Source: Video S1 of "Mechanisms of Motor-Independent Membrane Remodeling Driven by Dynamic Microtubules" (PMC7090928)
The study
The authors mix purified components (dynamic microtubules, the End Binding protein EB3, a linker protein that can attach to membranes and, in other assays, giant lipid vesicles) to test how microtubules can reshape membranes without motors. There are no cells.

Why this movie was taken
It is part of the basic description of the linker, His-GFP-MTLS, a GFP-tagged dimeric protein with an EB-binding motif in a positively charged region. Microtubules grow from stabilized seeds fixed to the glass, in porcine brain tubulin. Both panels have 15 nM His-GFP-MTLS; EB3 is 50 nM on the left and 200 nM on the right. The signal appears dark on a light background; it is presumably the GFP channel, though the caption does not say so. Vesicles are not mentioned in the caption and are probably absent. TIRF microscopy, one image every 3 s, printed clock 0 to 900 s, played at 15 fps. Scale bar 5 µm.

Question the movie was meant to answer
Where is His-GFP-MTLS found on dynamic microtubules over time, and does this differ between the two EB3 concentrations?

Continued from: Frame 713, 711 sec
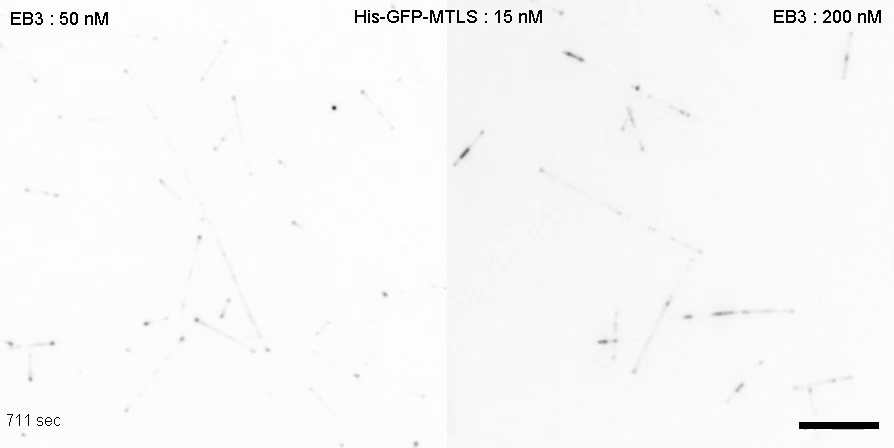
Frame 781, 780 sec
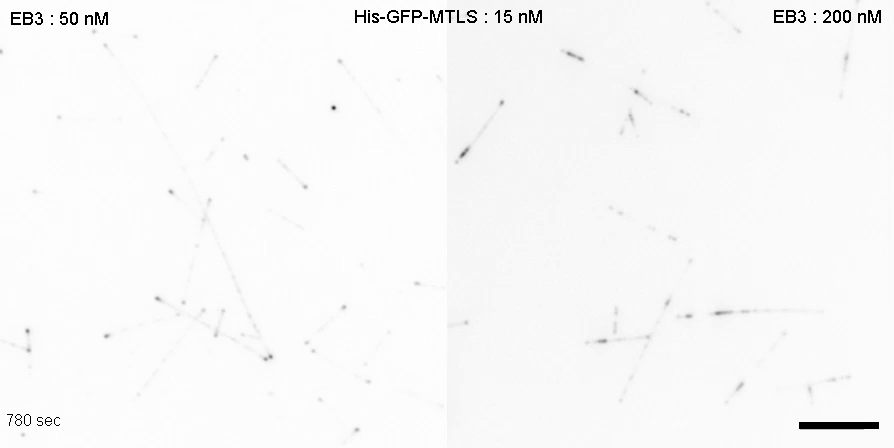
Collapse at 200 nM EB3 again stops where the same end has stopped before. The longest microtubule loses about 5 µm from its free end between 723 and 744 s, at up to 18 µm/min, and stops at the linker bead where this end also stopped by 39, 207 and 324 s. Such a fixed stop is probably the end of its seed, so its slight regrowth by 780 s is more likely a restart than a rescue caused by linker there. Its other end sheds about 2 µm by 735 s. Elsewhere arms grow from dense segments at about 2 µm/min, but one arm of over 2 µm vanishes between 768 and 780 s.

At 50 nM, a microtubule nearly 5 µm long disappears by 723 s. Another collapses, shows a brief linker-marked restart at 735 s, fades, and restarts by 768 s, as a seed would. Two growing tips cross other microtubules and continue at about 2 µm/min, so crossing is no barrier, although one spot dims after passing. A third microtubule grows at 2.4 µm/min at one end and 0.8 at the other.

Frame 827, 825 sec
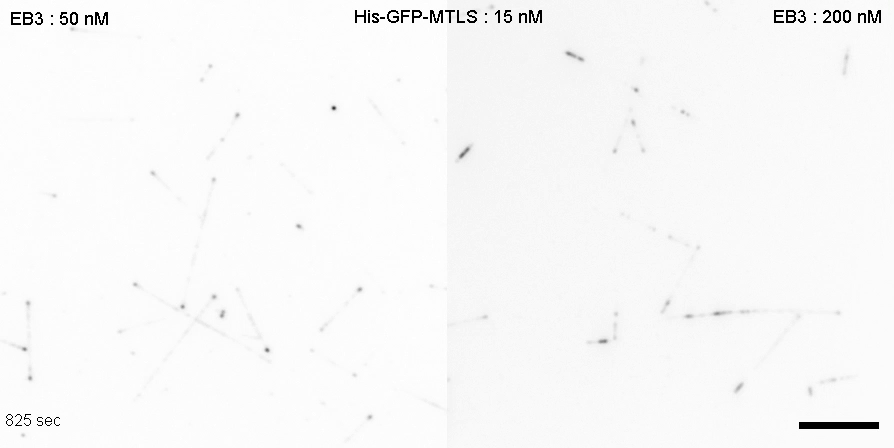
The longest 50 nM EB3 microtubule undergoes a catastrophe, losing about 17 µm between roughly 786 and 825 s. Its end retreats at a nearly steady 24 µm/min and carries a weak linker spot at several points. It passes a crossing microtubule and faint beads without stopping, so neither reliably halts shrinkage. A neighbour's bright tip spot dims from about 795 s while the end still creeps forward, then about 2 µm is lost by 825 s. Linker loss can therefore precede catastrophe, probably as the EB3-binding cap erodes. One vertical microtubule's upper tip instead advances at about 2.4 µm/min.

At 200 nM, the longest microtubule loses its roughly 6 µm lower arm by 804 s, near 17 µm/min. It too shrinks through a crossing, with a weak end spot, but stops at a dense segment while its other end grows. Another dense segment sheds its 4 µm arm by 816 s, and a third loses about 2.5 µm. All three dense segments persist, strengthening the view that they are stabilized seeds.

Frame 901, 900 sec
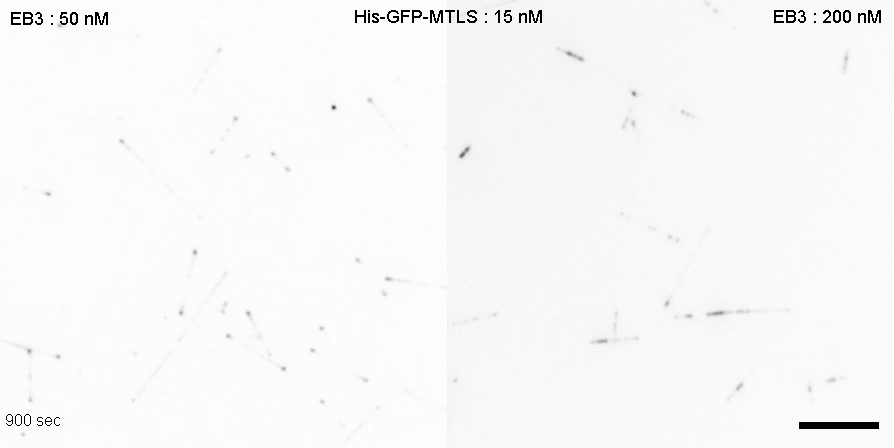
The movie ends with the same dynamics it began with: catastrophes outpace growth late at 200 nM EB3, yet linker-rich seeds survive. Between about 876 and 900 s, the longest microtubule there loses nearly 5 µm, a diagonal one that had grown past it sheds over 6 µm (near 18 µm/min), and another dense segment drops both arms. The segments persist.

At 50 nM, the microtubule at the right dims its tip spot by 864 s while still growing at about 2.3 µm/min, then collapses after 876 s. This again suggests that the EB3-binding cap can erode before catastrophe. Another sheds about 8 µm between 852 and 876 s, regains a spot and regrows. A collapsed vertical one restarts by 864 s with a spot at each end.

Across the recording, linker sits mainly at growing tips at 50 nM, and at tips plus lattice, especially probable seeds, at 200 nM. Higher EB3 thus probably broadens its binding without obviously changing growth speed or preventing catastrophe.

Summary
Tubulin adds to microtubule ends on fixed seeds. From other work, EB3 binds the short-lived GTP-like cap and recruits His-GFP-MTLS, so the linker follows growth by exchange, without a motor. Throughout 0–900 s, linker-marked leading ends advanced at about 2.0 µm/min at both EB3 concentrations. Slower opposite ends (roughly 0.4–1 µm/min), probably minus ends, could carry linker too. Ends then switched abruptly to shrinkage, mostly at 11–30 µm/min, usually as the tip spot was lost, and opposite ends of one microtubule switched independently. At 50 nM, one microtubule lost about 17 µm between 786 and 825 s. Most collapses ran back to a position where the same end had stopped before, and regrowth with a new linker spot began there, as expected at seed ends. A few ends were rescued farther out, on old lattice (129 s at 200 nM; about 465 s at 50 nM). At 200 nM, dense linker-rich segments within these fixed stretches survived repeated arm losses (171–180, 354–369, 804–816 and 876–900 s). Neither panel settled into a steady length.

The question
The movie answers this partly. At 50 nM EB3, His-GFP-MTLS sits mainly in compact spots at growing ends, with faint lattice signal (219, 369 s). At 200 nM it still marks growing tips (219, 660 s), but also forms dense segments and beads along microtubules, visible from 0 to 900 s. Compared with tips in the same panel, lattice behind fast-growing ends carries roughly a tenth of the tip signal at 50 nM and a fifth at 200 nM. Higher EB3 therefore probably broadens binding. The largest contrast is at the probable seeds, which are faint at 50 nM but partly dense at 200 nM. Some beaded "lattice" was two overlapping microtubules (468–570 s). Seeds are not separately labelled, and one field per condition, unknown contrast scaling and no EB3-free control limit quantification.

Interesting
1. Linker spots ride some shrinking ends at both EB3 levels (42–57 and 261–291 s at 200 nM; 516–525 s at 50 nM), and long collapses were somewhat slower at 200 nM (median about 17 against 22 µm/min). Linker may bind old lattice, be gathered by the retreating end, or slow it. I am fairly sure of the spots, moderately of the rate difference, unsure of the mechanism. Test with two-colour EB3 and linker imaging, with and without each protein, and an EB-binding mutant.

2. Stops at linker-rich sites (396, 723–744 s at 200 nM) are mostly fixed places used by the same end again and again, so they fit seed ends and are not evidence that linker promotes rescue. Dense linker covers only part of some of these stretches. In other work EB3 did not favour GMPCPP lattice over GDP lattice [PMC6398475], so if the seeds contain GMPCPP, direct linker binding may contribute. Confidence in seeds is high, in the cause of the density low. Test with labelled seeds, with linker alone and with EB3.

3. A few tip spots dim well before catastrophe (from about 804 s, 15 s ahead, and by 864 s at 50 nM), but most keep about 85–90% of their signal until the last 3 s image at both EB3 levels. The EB3-binding cap may erode early at some ends and be lost quickly at most. Confidence is moderate, because 3 s sampling is coarse. Test by aligning many catastrophes in faster EB3, linker and tubulin recordings.

